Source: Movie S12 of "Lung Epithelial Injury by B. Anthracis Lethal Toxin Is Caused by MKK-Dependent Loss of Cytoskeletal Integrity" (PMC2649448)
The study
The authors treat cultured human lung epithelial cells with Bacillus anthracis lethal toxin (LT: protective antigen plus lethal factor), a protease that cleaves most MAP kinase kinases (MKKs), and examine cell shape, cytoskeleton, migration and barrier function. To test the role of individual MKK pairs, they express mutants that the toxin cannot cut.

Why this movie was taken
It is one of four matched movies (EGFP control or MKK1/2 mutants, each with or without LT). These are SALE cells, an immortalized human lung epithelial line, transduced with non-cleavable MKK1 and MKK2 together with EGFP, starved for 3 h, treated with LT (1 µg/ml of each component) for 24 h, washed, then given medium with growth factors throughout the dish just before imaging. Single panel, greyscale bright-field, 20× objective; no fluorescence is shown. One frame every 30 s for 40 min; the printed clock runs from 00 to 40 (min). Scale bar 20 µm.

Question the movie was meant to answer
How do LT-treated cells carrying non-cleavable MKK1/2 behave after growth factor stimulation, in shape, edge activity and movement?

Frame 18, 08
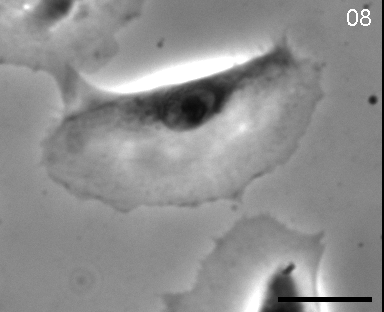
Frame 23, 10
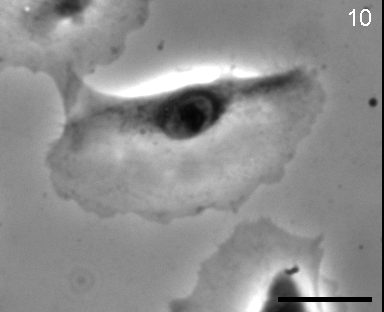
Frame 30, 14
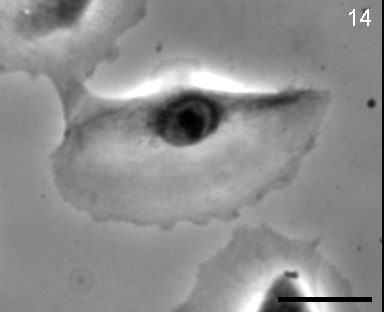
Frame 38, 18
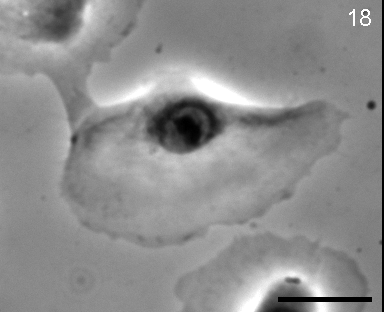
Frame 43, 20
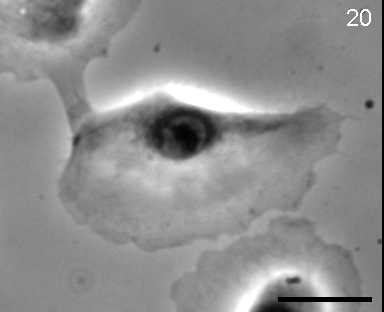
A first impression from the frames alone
Each corner release is followed within minutes by a new veil at the middle of the rear, as if the rear runs a load-release-protrude cycle. Seen: the untethered corner lets go around frames 18-23 and a thin rim appears behind the nucleus by about frames 23-26. That veil then withdraws (frames 39-46), the rear edge tightens, and the tethered corner snaps free between frames 46 and 47. By frames 49-51 the halo splits and a second rim appears at nearly the same place. The two main releases are about 13 min apart, and each precedes a veil by only a few minutes. Inference: contractile tension at the rear may normally suppress protrusion there. Losing an anchor would drop that tension and permit a veil, and renewed contraction would remove the veil and load the next anchor. The notes describe these events singly, not as a repeating coupled sequence. Two repeats in one cell could be coincidence.

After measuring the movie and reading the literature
Two rear veils do not clearly follow releases
One crawling lung cell twice pushed out a thin sheet at its back around the time a rear anchor let go, but the second sheet (1 of 2) showed a faint first trace just before its anchor snapped, and the next-door cell made a rear sheet without any visible release, so a repeating release-then-protrude cycle is not shown.

What decides the matter could not be tested here: there are 2 releases and 2 veils in 1 cell, no scorable release in 5 other movies viewed as sampled sheets, and no readout of force, myosin or Rac. The one ordering test available went against release-as-trigger in 1 of 2 events.

The events the first reader listed are in the movie. The right rear corner thins to a spike and lets go mainly over frames 17-19; a thin rim stands behind the nucleus by frames 24-25; it is lost by about 39-41; the tethered left corner snaps free between frames 46 and 47; a second rim is plain from frame 48. They survive correction for about 2 µm of stage drift.

The claimed order is weaker. The tall rear edge throws a saturated halo 5-6 µm wide and both rims are first resolved at about that distance, so true onsets are hidden. Brightness just inside the halo rim first dips at the veil site in frame 23 for veil 1 and frame 46 for veil 2, one frame before the snap, against a baseline in frames 38-45. The first reader named this as refuting. I call it evidence against, not proof: it is one small dip, a second test sees the rim only after the snap, and the tether may already have been failing.

The middle of the rear speeds up before the release in 2 of 2 events, so release may be a co-product of a retraction pulse. That reading also has failures. When veil 2 first shows, the rear has begun to slow only near the veil site, and is near or at peak speed elsewhere. The neighbour's flank veil at frames 20-21 has neither a visible release nor a visible retraction pulse before it, though its other end is out of frame. In S3 a rear retracts without a veil in sampled frames. Chance remains a serious rival; circular shifting gives 3 of 81, with times chosen after the fact.

Nor is there a cycle: veil 1 draws back minutes before the rear speeds up, and veil 2 never withdraws but becomes a broad lamella.

The paper text found, and Figs 4 and 5, report only restored leading-edge formation and motility. Trailing-edge protrusions that redirect keratinocytes are published. Release-triggered mid-rear protrusion was not found in print, but it is not shown here either.

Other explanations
(1) Independent or growth-factor-driven protrusions, coincident by chance (about 30%). For: the neighbour's rear veil starts at frames 20-21, within 2 min of veil 1 at 23-24; n=2; times chosen after the fact. Against: 3/81 circular shifts, which is weak.
(2) Release lowers rear tension and permits a veil, the first reader's idea (about 20%). For: the order holds in event 1 (lag 2-3 min), and in event 2 the contour test resolves the rim only 1 min after the snap. Against: the frame-46 dip precedes the snap in 1 of 2 events; 1 neighbour veil has no visible release (other corner off-field).
(3) Optical onset effect: a pre-existing thin rim masked by halo saturation and revealed as the halo changes with rear shape (about 10%). For: rims first appear already about 6 µm out. Against: rim 2 later expands into a lamella, and the halo is fully closed at frames 44-45.

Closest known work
Nearest, opened by keyword: PMC10881163. Phase-contrast keratinocytes; Cdc42 depletion induces frequent protrusions at the trailing edge that often change migration direction. Same: a new protrusion where the edge had been retracting, with change of direction. Differs: no link to corner or tether release in the passages read. What is left as new: only the timing beside anchor release, which is 2 events in 1 cell and not shown to be causal.
PMC7380942 (opened by keyword): RhoGTPase waves from the front reach the rear, cause transient oscillations with low-RhoA periods, and the rear retracts. Same: transient change of state at the rear. Differs: MDA-MB-231 cells, biosensors and modelling; no anchor release or rear veil in the passages read.
Abstract only, not opened: PMC13279283, long-range mutual activation of Rac and Rho through mechanics, at opposite poles; PMC6863396, low membrane tension promotes RhoA-driven rear retraction, the opposite local consequence; PMC5305267, membrane tension as long-range inhibitor of polarization; PMC10724141, protrusion-retraction cycles through Rac-Rho crosstalk.

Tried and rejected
Raw kymographs were misleading because of about 10 px stage drift and were redone after registration. A Hessian rim-strength score picked up veil 1 (frame 24) but was too noisy for veil 2. The outer-contour notch test found rims at frames 25 and 48, missed the visible rim of frame 24, and found nothing at frames 46-47; the inner-halo dip test catches both veils earlier (23 and 46) and was preferred for that reason, but the choice was made after seeing the frames. One lower-cell kymograph line crossed the scale bar and was discarded. That veil 2 is a leftover of veil 1 has no support, since the halo re-closes in frames 44-45, but saturation prevents exclusion.

